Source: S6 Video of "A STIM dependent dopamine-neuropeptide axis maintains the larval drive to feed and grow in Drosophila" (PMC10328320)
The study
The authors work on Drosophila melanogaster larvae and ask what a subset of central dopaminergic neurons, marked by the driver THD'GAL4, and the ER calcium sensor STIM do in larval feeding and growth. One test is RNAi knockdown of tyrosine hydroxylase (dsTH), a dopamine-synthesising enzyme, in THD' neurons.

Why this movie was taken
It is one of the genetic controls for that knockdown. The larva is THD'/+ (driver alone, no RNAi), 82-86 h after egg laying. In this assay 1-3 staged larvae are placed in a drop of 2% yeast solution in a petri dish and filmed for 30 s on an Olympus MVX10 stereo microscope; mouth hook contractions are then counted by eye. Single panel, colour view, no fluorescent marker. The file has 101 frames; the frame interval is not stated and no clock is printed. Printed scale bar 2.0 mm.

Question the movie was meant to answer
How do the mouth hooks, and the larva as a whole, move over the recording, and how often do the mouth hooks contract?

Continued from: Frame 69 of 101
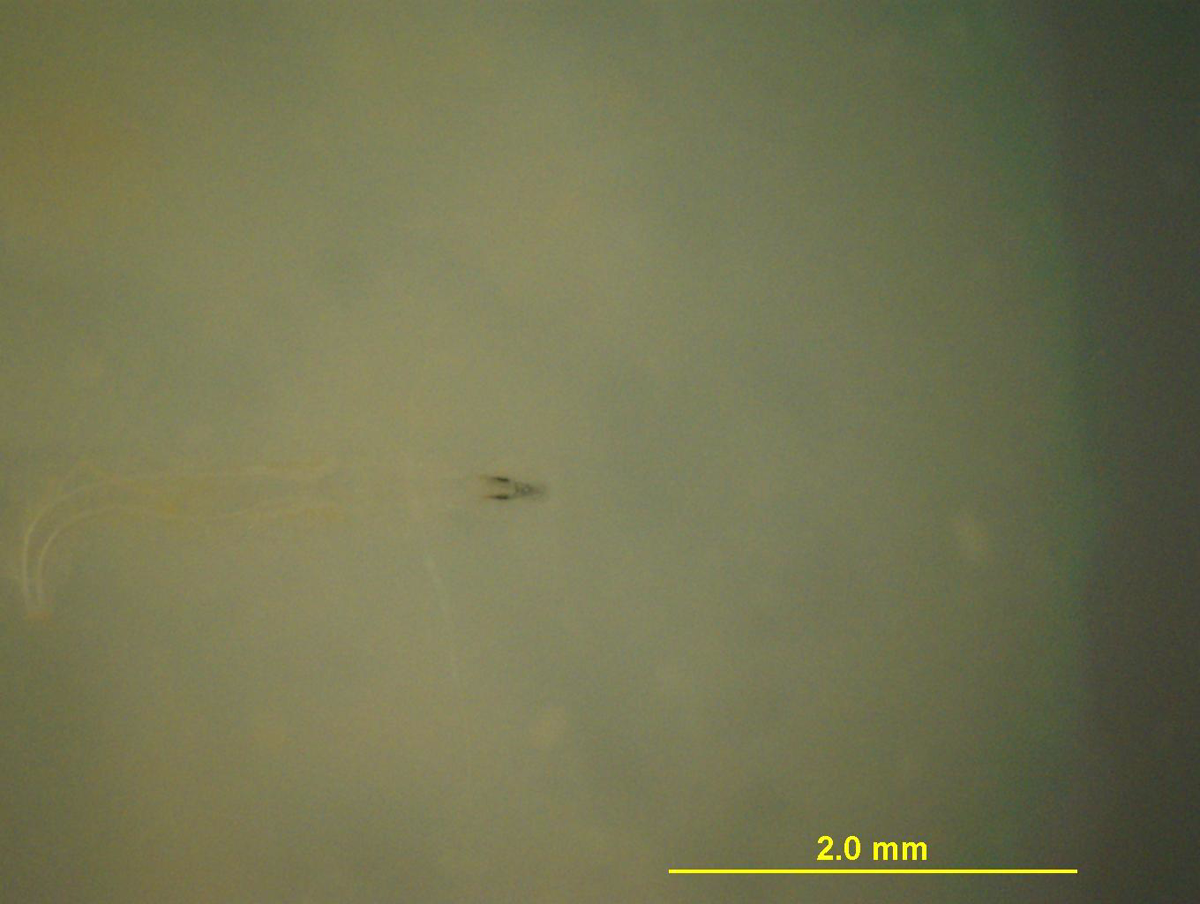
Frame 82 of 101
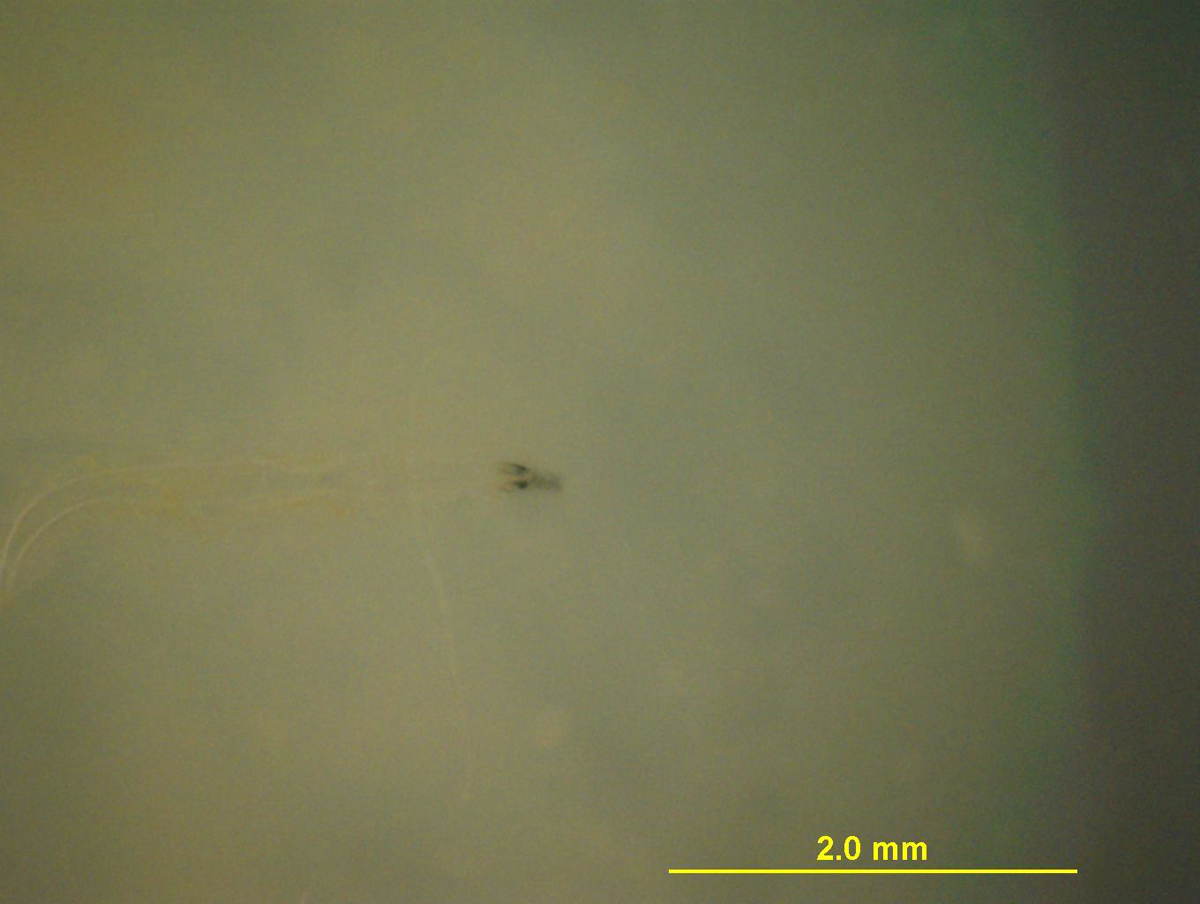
The larva keeps feeding strokes going while its rear uncurls again, so the weak stride-like step of the previous interval is not visibly repeated. The mouth hooks complete at least two more cycles, from long Y to compact fork, back to Y, compact and Y again. In the first retraction the sclerites shorten, then the whole fork draws back about 0.15 mm; in the last cycle they lengthen before the fork moves forward. Hook opening and head movement are therefore partly separate, probably because hook muscles and those moving the feeding skeleton or head act at slightly different phases.

The head is close to holding its place: successive fully extended tips, and successive retracted ones, lie only about 0.03 mm farther forward relative to background particles. The tail swings outward, away from the head, by at least 0.15 mm, mostly early. This fits relaxation of hind muscles on the inner side of the curve, straightening the rear. No peristaltic wave is visible, which favours feeding over locomotion, although the tail now meets the field edge and a rear step could be missed.

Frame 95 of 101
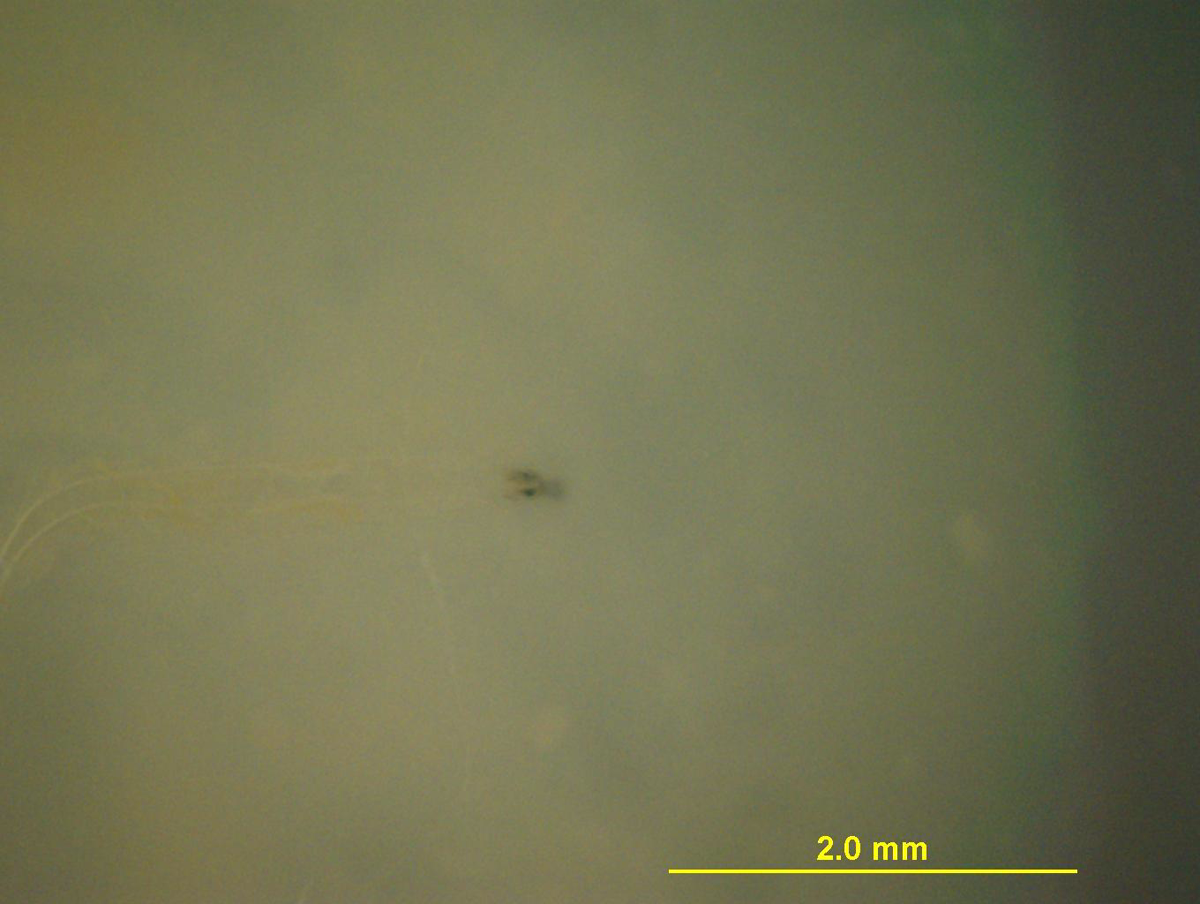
The larva is feeding almost in place. The mouth hooks complete two full cycles and return to nearly the same position, with a net gain of under 0.05 mm relative to background particles.

Both cycles run in the same order: the fork draws back (0.2 to 0.25 mm at the tips) as it shortens to a more compact shape, the sclerites lengthen into a sharp, long Y, and then the whole fork advances about 0.15 mm. This repetition supports the earlier idea of a phase lag between hook protraction and movement of the head or feeding skeleton. Because the tips advance along with the rear of the fork, they are not held by the substrate at that point, which argues against the head being drawn up to anchored hooks here. Raking yeast is the likelier use.

In both cycles the feeding skeleton is sharpest while drawn back with the hooks out, and blurs at the forward end although the background stays equally clear. The head therefore probably also dips or tilts with each stroke, so part of the shortening may be the hooks swinging out of the plane of view.

The rear tracheal bend shifts outward only slightly and no peristaltic wave is visible, although the tail lies out of view. The apparent six to seven frames per cycle remains a lower bound on stroke frequency.

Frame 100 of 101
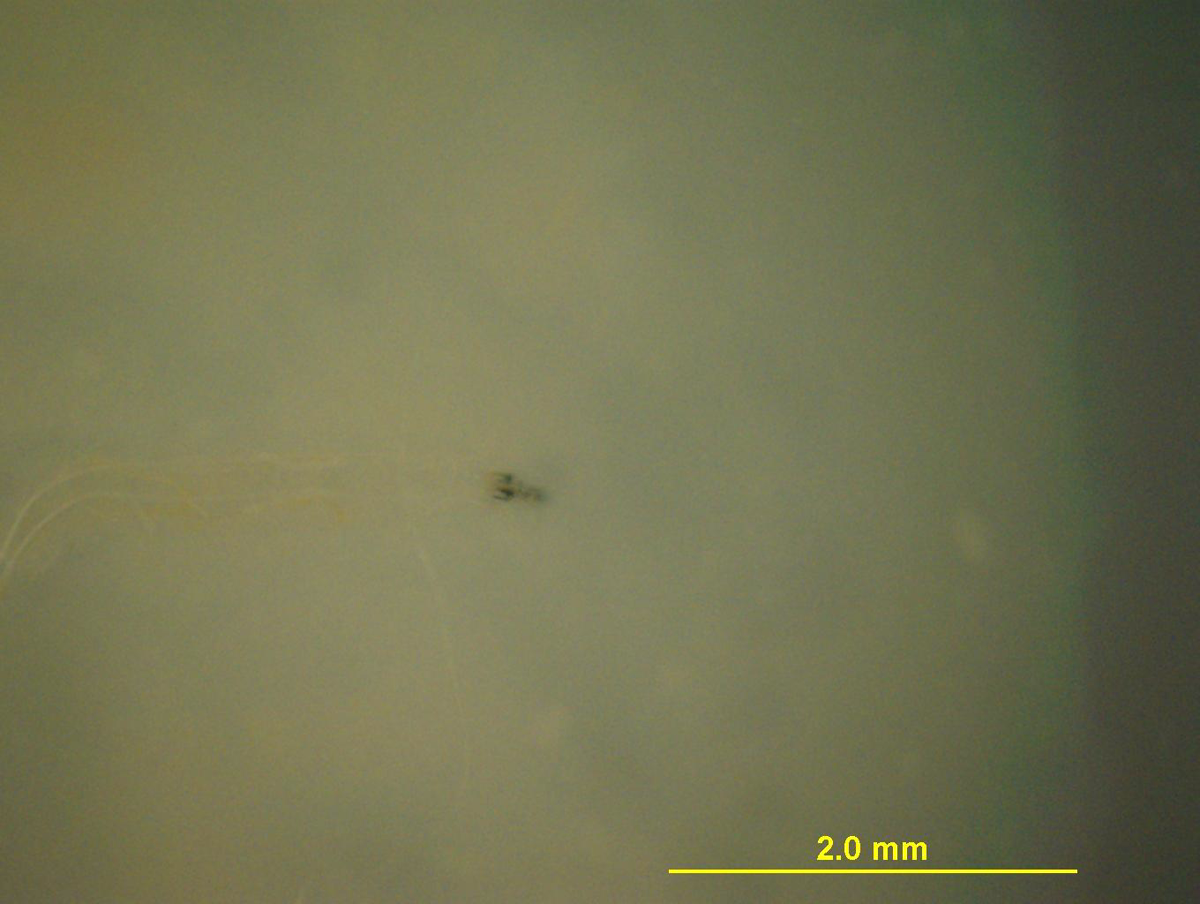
The larva is in mid-stroke, repeating the earlier sequence without crawling. Over three frames the mouth hooks close from a long Y to a compact fork, with the tips drawing back about 0.2 mm and the rear of the sclerites just over 0.1 mm. The sclerites then lengthen again by about 0.1 mm in a single frame, before the whole fork advances nearly 0.1 mm. The slow retraction is probably the food-raking power stroke and the quick protraction its recovery, but if the true rhythm outruns the sampling, this timing and order could be stroboscopic artefacts.

The hooks finish about 0.07 mm behind their start because the advance is unfinished. The rear tracheal bend barely moves, so the head and front body probably telescope back slightly with each stroke.

So far, this driver-only larva has cycled its hooks repeatedly, closing them about every six frames (range five to nine) for fourteen resolved cycles, while mostly straightening and reaching. That shows persistent feeding-type motor output, but gives no rate per second without a known frame interval.

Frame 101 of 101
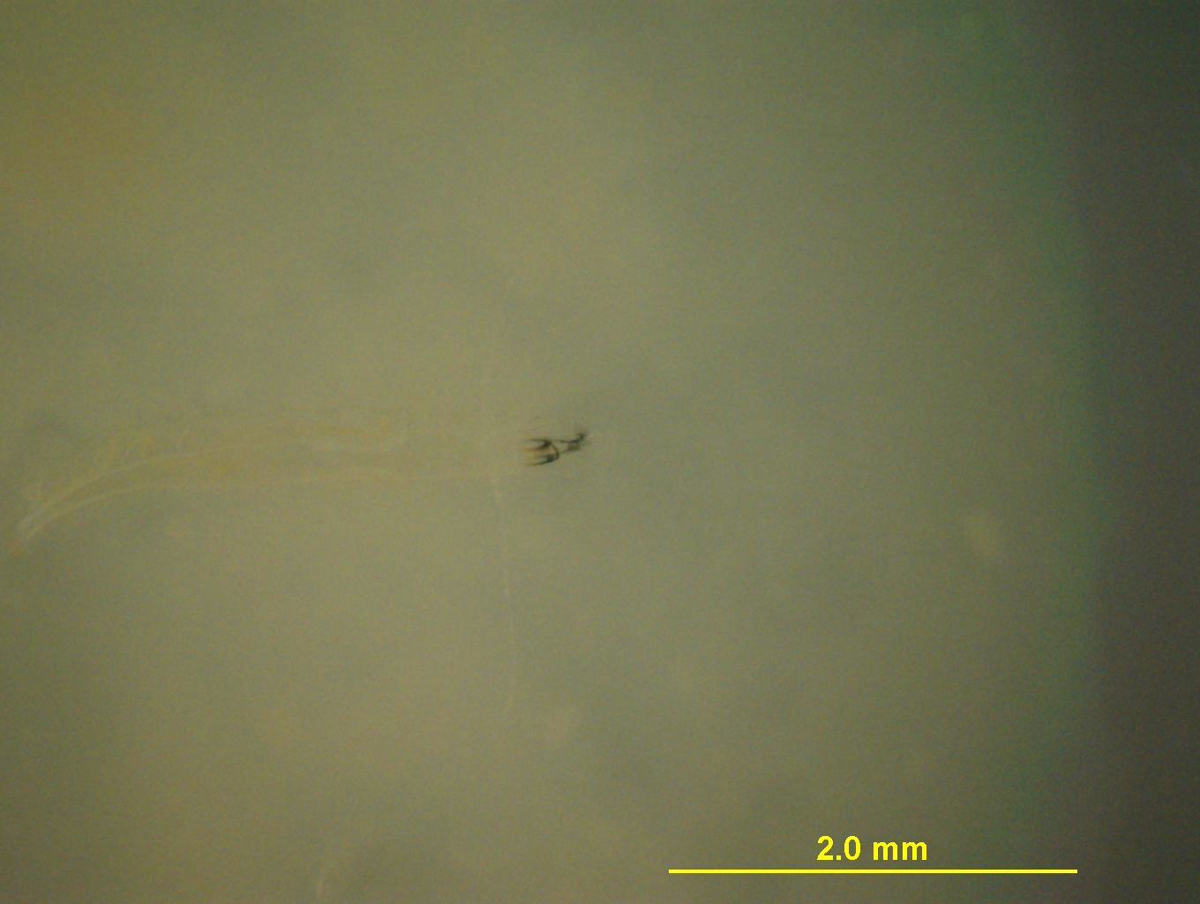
The larva is now in a new position, with its whole body displaced at once. The tail, out of view a frame ago, is visible again as the converging tracheal ends, and the quarter-turn bend has opened into a shallow arc. The mid-body has shifted about 0.2 mm and the hooks about 0.25 mm relative to background particles, mostly sideways to the body axis. The mid-body shift is three times the largest between any earlier pair of frames, and the feeding skeleton has also come into sharper focus, so a longer gap before this last frame is likely. The change is then the sum of movements that were not recorded.

Straightening of the rear as inner-side muscles relax, together with a sideways head turn, would produce most of it; a crawling step in the gap is possible but was not seen. The visible trunk-to-hook path is close to its length when the tail was last fully in view, so there is no clear sign of stretching.

The sclerites form a sharp, open Y of about the usual extended length, swung by roughly 30° as the head turns, with the mouth hooks distinct at the front. This is the extended phase of a stroke, so the larva is probably still feeding, but no cycle can be counted across the gap.

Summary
In fly larvae generally, pattern generators in the subesophageal zone drive mouth hook, head-tilting and pharyngeal muscles (PMC4529123), so the hooks alternately extend and retract and rake yeast toward the mouth. This driver-only larva, which presumably makes dopamine normally, kept such strokes going. Frame times are unknown; a 30 s file would give about 0.3 s per frame.

It began curled in a C (frame 1), swept its head (to frame 9), then cycled its hooks while the front half straightened (10-23). Strokes continued with slower forward reaching (23-45), with hardly any net advance (46-58), with one weak stride-like step (58-69), and then almost in place (70-100). The rear uncurled in bouts (23-32, 45-56, 69-75). The last frame shows the whole body displaced and probably follows a gap.

Between frames 1 and 101 the hooks advanced about 1.2 mm relative to a background particle, but the tail ended about 0.5 mm farther back. Straightening and lengthening, probably through body-wall muscle relaxation and internal pressure, therefore explain most of the movement.

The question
Partly answered. The hooks alternate between a compact fork (about 0.17 mm; frames 26, 39, 60) and a long Y (up to 0.3 mm; 21, 47, 86), persistently from about frame 10 to 100. The whole larva mainly uncurls and reaches; the one possible stride seen is at 58-69, where the rear is drawn up just over 0.1 mm and the head then gains about 0.2 mm.

Fourteen cycles were resolved between frames 10 and 97, on average one per 6.3 frames (range five to nine). If the file spans 30 s, that is roughly one stroke per 2 s, but the file could be a shorter clip, and faster strokes could be aliased, so a rate per second cannot be given. Strokes used for feeding and gripping cannot be fully separated. One control larva says nothing about dsTH without the matching knockdown movies. In earlier work lowering dopamine after the larval nervous system had developed left feeding normal, while embryonic knockdown of tyrosine hydroxylase reduced it (PMC3364880), so any difference need not reflect dopamine acting at the moment of filming.

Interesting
1. Hook extension precedes advance of the whole fork (45-49, 78-82, 85-88, 91-94), and the feeding skeleton blurs at the forward end of the strokes while the background stays clear. Hook muscles and head-tilting or protractor muscles may fire at different phases, so that the head dips as it reaches. Confidence is low to moderate, because sparse sampling could create the order. High-speed side-view filming with motor nerve recording would test it.

2. Strokes persist whether the head reaches (10-45), stalls (46-58) or stays in place (70-100). The feeding rhythm may run independently of body posture, with reaching added by body-wall motor circuits. Confidence is moderate. Tracking stroke phase and body length together, while silencing body-wall motor neurons, would test this.

3. The longest cycle of the regular rhythm (nine frames, 51-60), with the hooks held compact at 58-61, coincides with the start of the only visible rear step. The feeding rhythm may pause while a crawling movement begins. Confidence is low, since it happened once. Longer films scoring hook phase against tail steps would test it.

4. The rear uncurls in bouts, with the tail moving away from the head while strokes continue (23-32, 45-56, 69-75). This could be slow relaxation of a bend, or repositioning of the posterior spiracles for air. Confidence is low, since spiracle contact with the surface is not visible. Side-view filming at varied liquid depth or oxygen, with calcium imaging of hind muscles, could distinguish these.

